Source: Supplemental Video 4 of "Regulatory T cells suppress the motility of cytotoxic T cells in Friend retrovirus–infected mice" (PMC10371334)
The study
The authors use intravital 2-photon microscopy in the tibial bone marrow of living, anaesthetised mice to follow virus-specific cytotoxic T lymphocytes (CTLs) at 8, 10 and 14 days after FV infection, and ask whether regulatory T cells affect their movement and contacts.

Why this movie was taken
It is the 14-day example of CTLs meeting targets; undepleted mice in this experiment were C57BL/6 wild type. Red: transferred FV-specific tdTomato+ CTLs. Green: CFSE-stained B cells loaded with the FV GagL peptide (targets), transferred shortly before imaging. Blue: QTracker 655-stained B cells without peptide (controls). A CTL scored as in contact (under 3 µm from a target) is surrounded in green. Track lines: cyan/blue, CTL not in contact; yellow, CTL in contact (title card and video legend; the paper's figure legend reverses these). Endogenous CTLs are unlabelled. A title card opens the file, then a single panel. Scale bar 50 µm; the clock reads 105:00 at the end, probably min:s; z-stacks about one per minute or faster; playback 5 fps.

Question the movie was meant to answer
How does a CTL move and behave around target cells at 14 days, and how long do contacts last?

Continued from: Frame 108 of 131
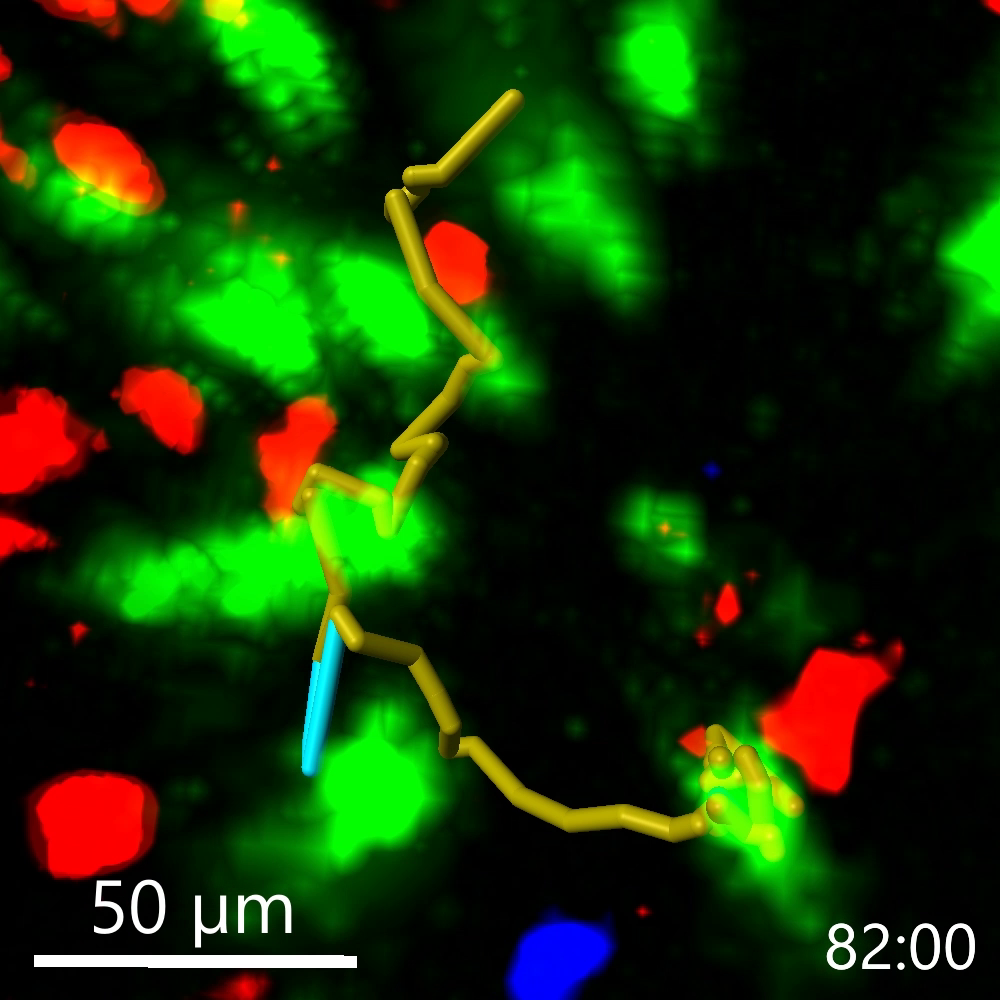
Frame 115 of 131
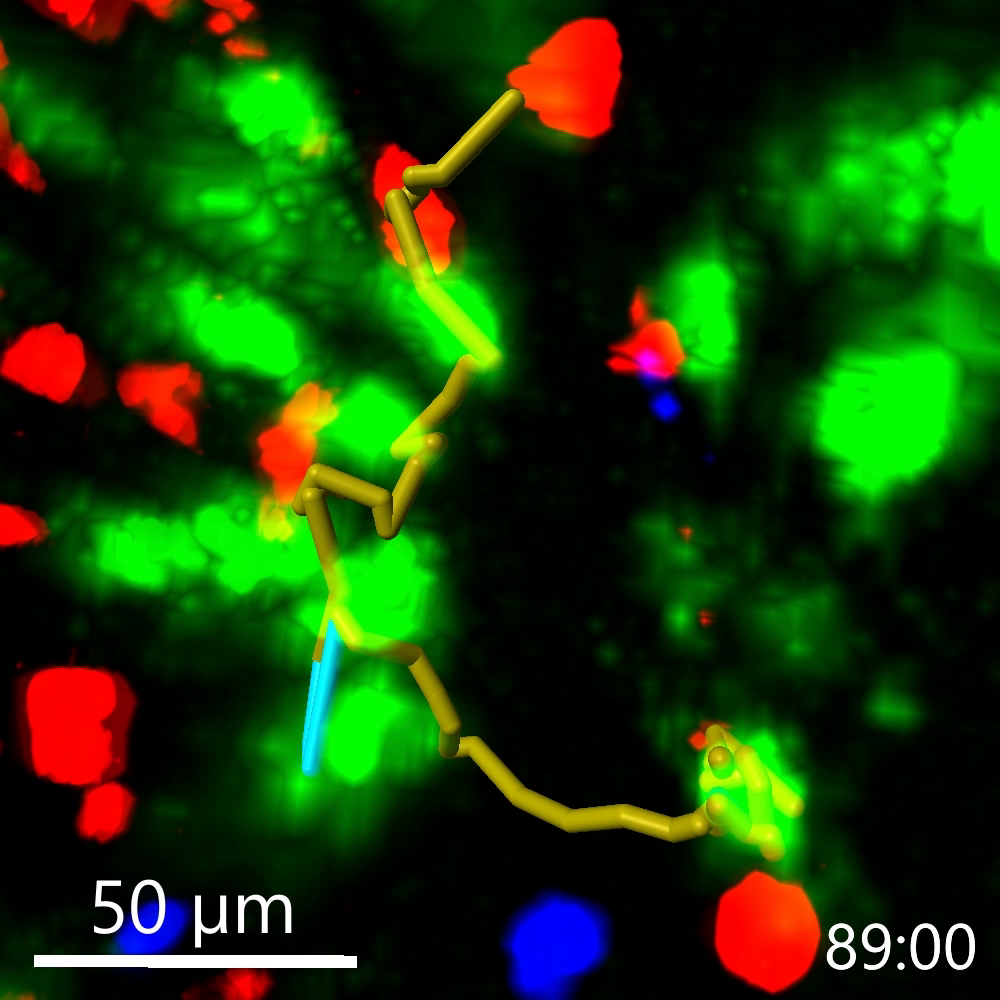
A large CTL re-probes the formerly tracked target without settling on it. It slides around the target's flank, overlaps it at 87:00, then largely clears it by 89:00, and the target keeps its size and brightness. No contact is marked and the old track is unchanged. The tdTomato+ sliver at its earlier site is visible only intermittently and does not migrate, so a second partner that holds on throughout is possible but not shown.

Another CTL travels about 18 µm from 85:00 to 87:00, then slows beside a cluster target, consistent with antigen recognition. The closest control test so far comes at 83:00–84:00, when a QTracker B cell passes within a few micrometres of a CTL and they separate by 85:00. That fits antigen-dependent retention, but brief target contacts end similarly. QTracker specks later overlap a CTL, possibly depth overlap or debris.

The isolated target is now diffuse, dim patches spread wider than the former cell, with the specks at its site still visible. Breakdown after repeated CTL contacts would look like this, and so would a cell that has left the imaged depth. A large target appears within one minute elsewhere, so such depth changes do occur here.

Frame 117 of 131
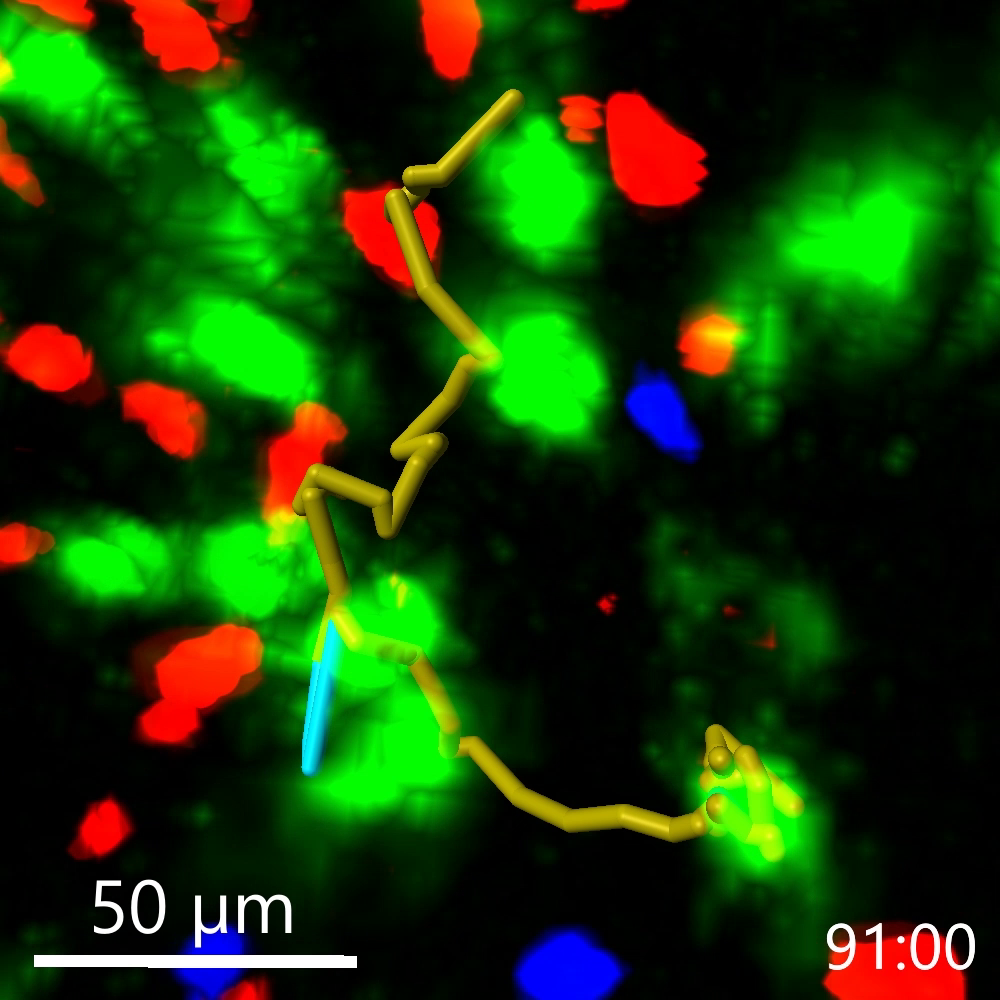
A CTL lying between a peptide-loaded target and a control B cell keeps the target, in the closest side-by-side comparison so far. At 90:00 its body overlaps or abuts both. By 91:00 it has moved about 7 µm away from the nearly still QTracker cell and onto CFSE signal, rounding up there. Antigen-driven receptor engagement and adhesion would explain this choice, but it is one event and chance crawling remains possible. The QTracker specks I called possible debris were probably the edge of this control. The target thins to a faint stripe as the CTL overlaps it; damage is possible, but depth loss fits equally.

The formerly tracked target persists with no CTL visible on it: the tdTomato+ sliver is not seen at 90:00 or 91:00 and nothing is marked. The large CTL leaves at roughly 10 µm/min.

Elsewhere, a bright target moves about 18 µm and parts from its CTL, apparently unharmed, while another CTL elongates and crawls about 20 µm toward the cluster. The waisted body stays.

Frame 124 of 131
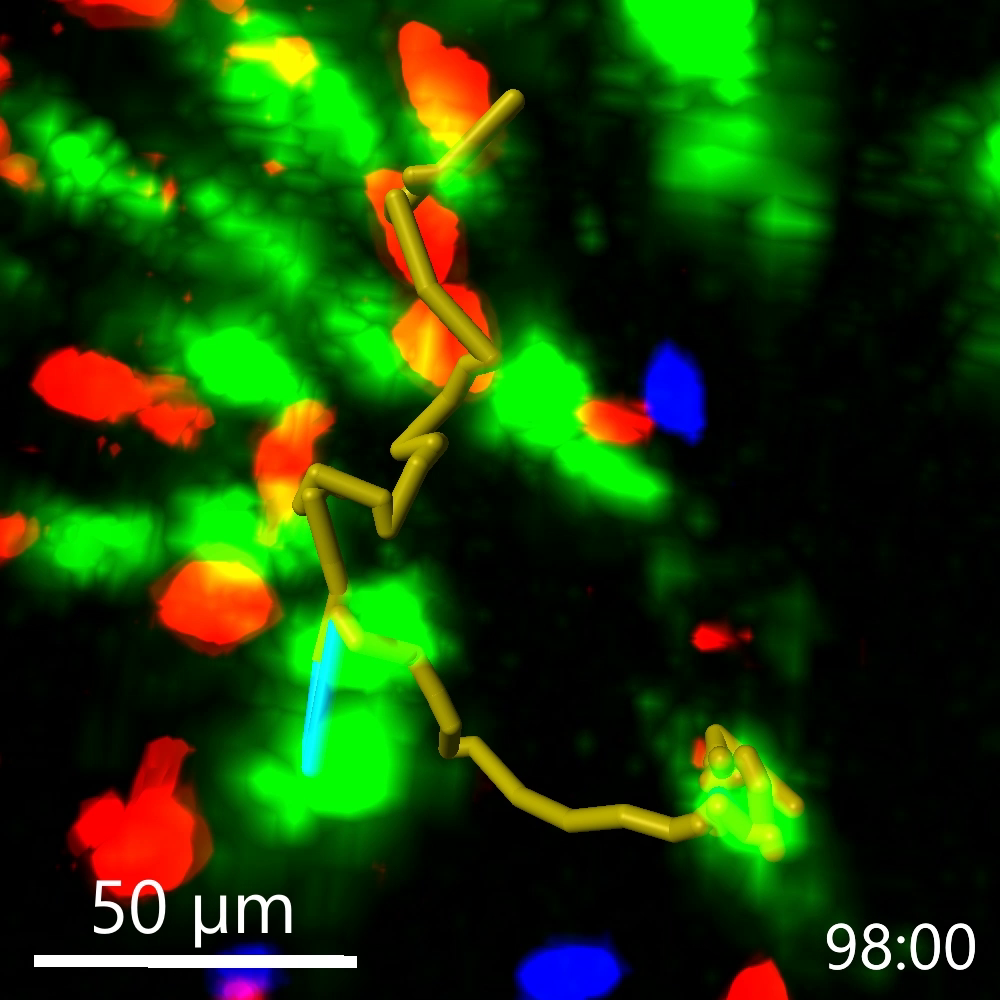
A small CTL holds a moving target but doesn't avoid the control beside it. From 91:00 to 93:00 the peptide-loaded target passes to the CTL's other side and joins a larger cluster target. By 95:00 the CTL is wedged between target and QTracker cell, and it overlaps both at 97:00. My "keeps the target" reading was therefore too strong: antigen engagement may hold it, but crowding could too. A second CTL overlaps another control from 96:00 to 98:00, so proximity alone needn't report antigen recognition.

A large CTL reaches the cluster target by 96:00, arches over it, then shifts along its flank, probably probing through a mobile contact. Another CTL apparently slides about 25 µm along targets by 95:00, then returns at roughly 7 µm/min, while the waisted body stays.

The formerly tracked target remains patchy but present, with no evident lysis. A tdTomato+ sliver reappears faintly at its fixed site at 93:00–94:00 and 98:00, too small and intermittent to show that a CTL is still engaged.

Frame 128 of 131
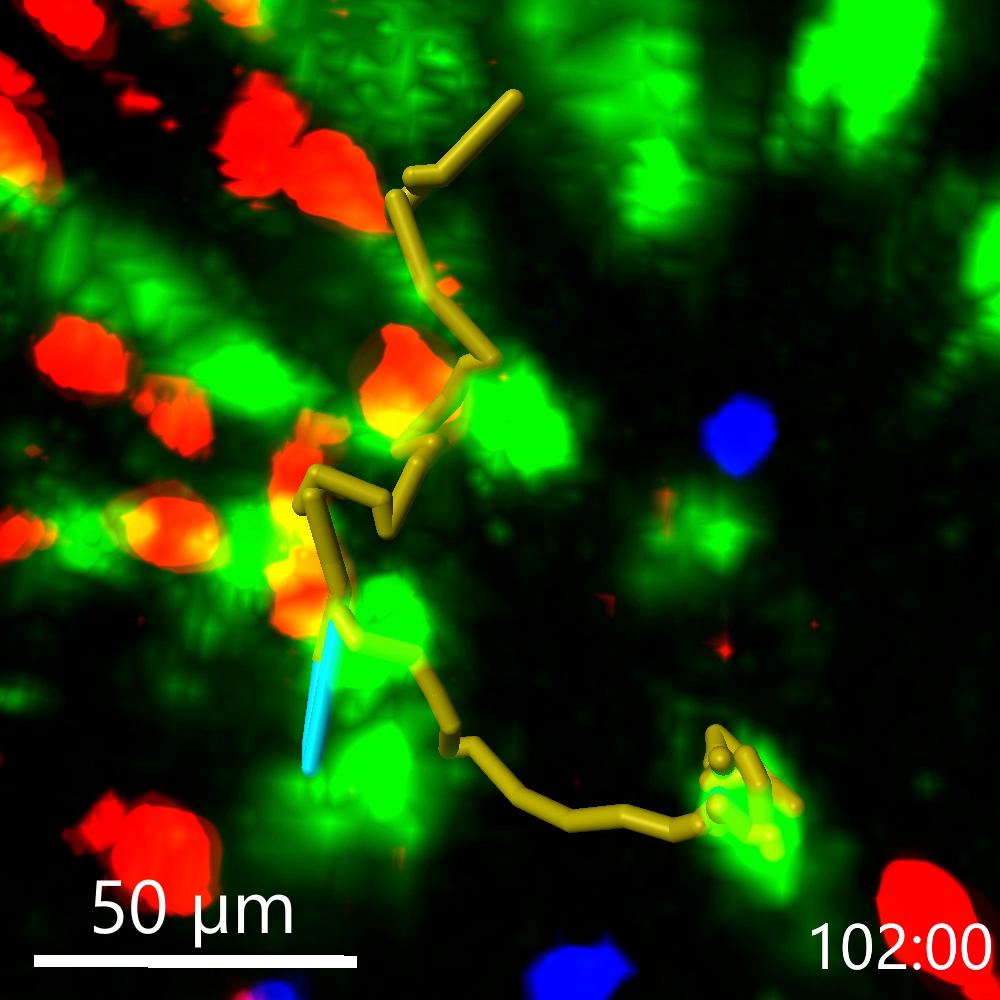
The small CTL wedged between a peptide-loaded target and a control B cell leaves with a different, smaller CFSE-labelled target. From 98:00 to 101:00 it slides off both the larger target and the QTracker cell, staying on this partner as they move away. This fits antigen-dependent adhesion and weakens the crowding explanation, though it remains one event. By 102:00 the CTL is a sliver and the target dims with it, so depth loss is likelier than a kill. The second CTL's overlap with another control also ends by 99:00.

Three CTLs crawl in parallel along the cluster at roughly 11–13 µm/min until 100:00 while the targets beside them barely shift, so tissue drift isn't responsible; a shared stromal or vascular route is probable. The leading one slides onto the motionless waisted body by 100:00, overlaps it at 101:00 and is emerging on its far side at 102:00, so it visits and moves on.

The formerly tracked target persists and brightens, with no evident lysis. The sliver at its edge shows at 101:00 but not at 102:00, which cannot settle whether a CTL remains.

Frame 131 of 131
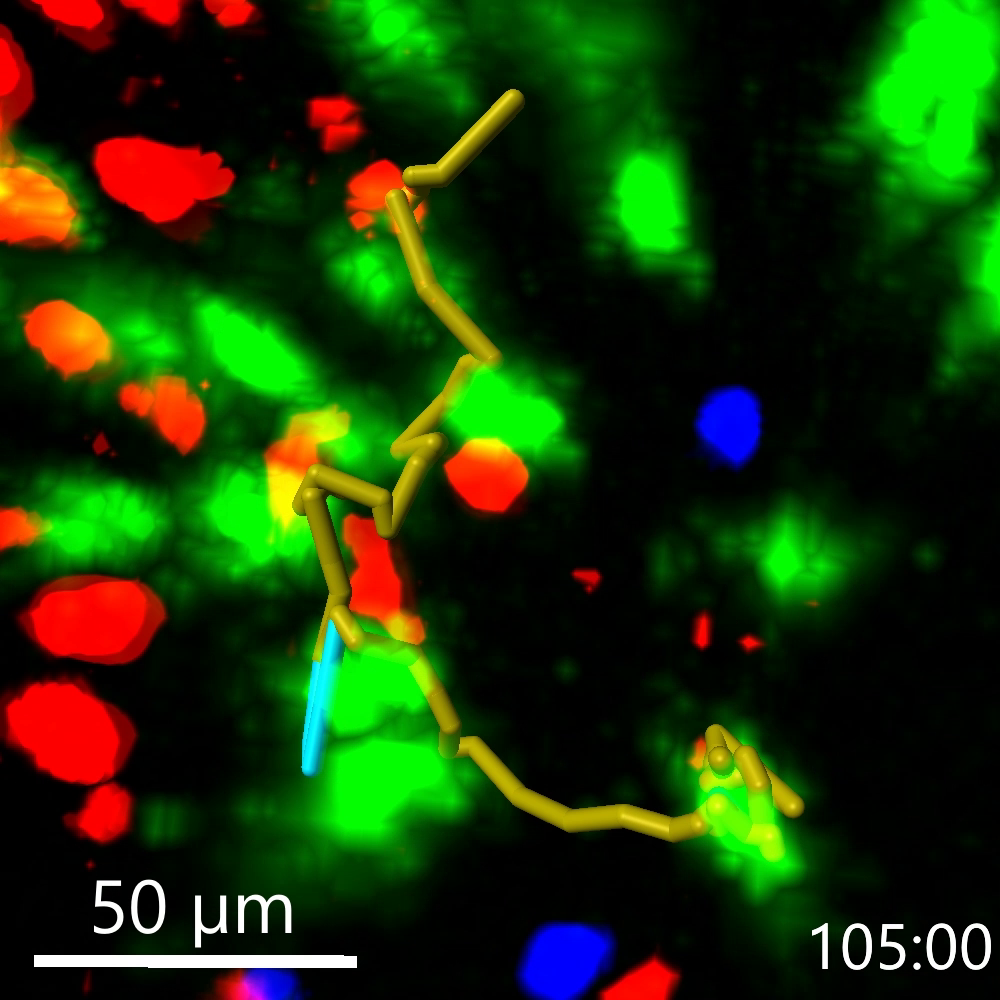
Neighbouring CTLs are still scanning when recording stops. The CTL that passed over the waisted body comes clear of it by 103:00 and slides over the adjoining target, then stretches to about 20 µm with one end still touching it. The waisted body keeps both lobes in place, so this was a visitor and not one of a pair breaking away. Another CTL moves about 20 µm in two minutes, then slows to about 5 µm/min against a bright target, as receptor engagement would predict. A third crawls about 18 µm off CFSE-labelled material.

The waisted and compact bodies have now held position for 105 minutes. They may be CTLs in very long arrest, but their lack of migration as targets and CTLs came and went fits equally well a settled cell such as an autofluorescent or tdTomato-laden phagocyte; no marker here distinguishes these.

The formerly tracked target is patchy but present, with a small tdTomato+ sliver at its edge from 103:00 to 105:00. No contact is marked, so I cannot count this as continued engagement; that the target survives earlier long contact fits slow, failed or restrained killing. Two QTracker controls barely move, without CTL partners, so antigen dependence remains suggestive only.

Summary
Virus-specific CTLs in the infected marrow crawl until a receptor recognises GagL on MHC class I; from other work, adhesion then slows them and allows killing. The tracked CTL reached CFSE-labelled targets within six minutes and scanned the cluster until 22:00, at about 6–7 µm/min from 14:00. That is close to the average for comparable CTLs in marrow at day 14 (6.8 µm/min; PMC11089113), so proximity alone did not slow it. It nearly stopped until 27:00, let go at 32:00–33:00, then turned back and re-engaged by 34:00. It left the cluster with one target, moving about 30 µm from 42:00 to 46:00, and was nearly arrested from 49:00, when other CTLs joined and left. Contact was last marked at 72:00; by 73:00 a large CTL was clear of the target and the track had stopped growing. A tdTomato+ sliver at the site afterwards could be a CTL's edge or a fragment. Neighbouring CTLs exchanged targets throughout. No lysis was clearly seen, but one isolated target, touched by several CTLs, broke into dim patches at 78:00–83:00. Two tdTomato+ bodies beside the cluster never migrated in 105 minutes, so they are either long-arrested CTLs or settled cells.

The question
The movie answers partly. This CTL alternates scanning, near arrest, brief detachment and joint travel, so a long contact is not one static synapse. Scored contact lasts about 25 minutes before the gap (frames 32–57), then about 38 minutes from 34:00 to 72:00 (frames 60–98), with missing markers at 8:00, 39:00–41:00, 63:00 and 68:00. The first bout involves a cluster, so it is not contact with one identified target. Identity is uncertain near 12:00–13:00, at 54:00, and at 69:00–72:00, when the outline jumps from a sliver to a larger CTL, so the last minutes and the true end are unsure. One chosen CTL cannot give typical durations. Controls met CTLs too rarely to establish antigen dependence, and regulatory T cell effects are untested.

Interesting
1. The target stays just ahead of the CTL at 42:00–46:00, so the target may tow its partner or the CTL may pursue it. I am fairly sure they travel together, less sure who leads. Faster imaging with motility-blocked B cells would test this.

2. The target held longest survives as a patchy CFSE body, while the isolated target, met only briefly by successive CTLs, loses its bright signal within about four minutes, six to ten minutes after its last visible touch. Nearby specks and the tracked target stay visible, so the whole field did not shift in depth. In other work, infected cells are likelier to die after several CTL contacts (PMC7793284), and serial hits could explain this loss. Confidence is low to moderate, because this target may simply have left the stack. Calcium reporters in CTLs and targets, with a caspase reporter in targets, would separate recognition from damage.

3. Three CTLs crawl in parallel at 11–13 µm/min around 98:00–100:00 while nearby targets barely shift. They may share a stromal or vascular route. Confidence in the shared movement is moderate, and low for the cause. Labelled vessels and stroma, then CXCR4 or integrin blockade, would test guidance.

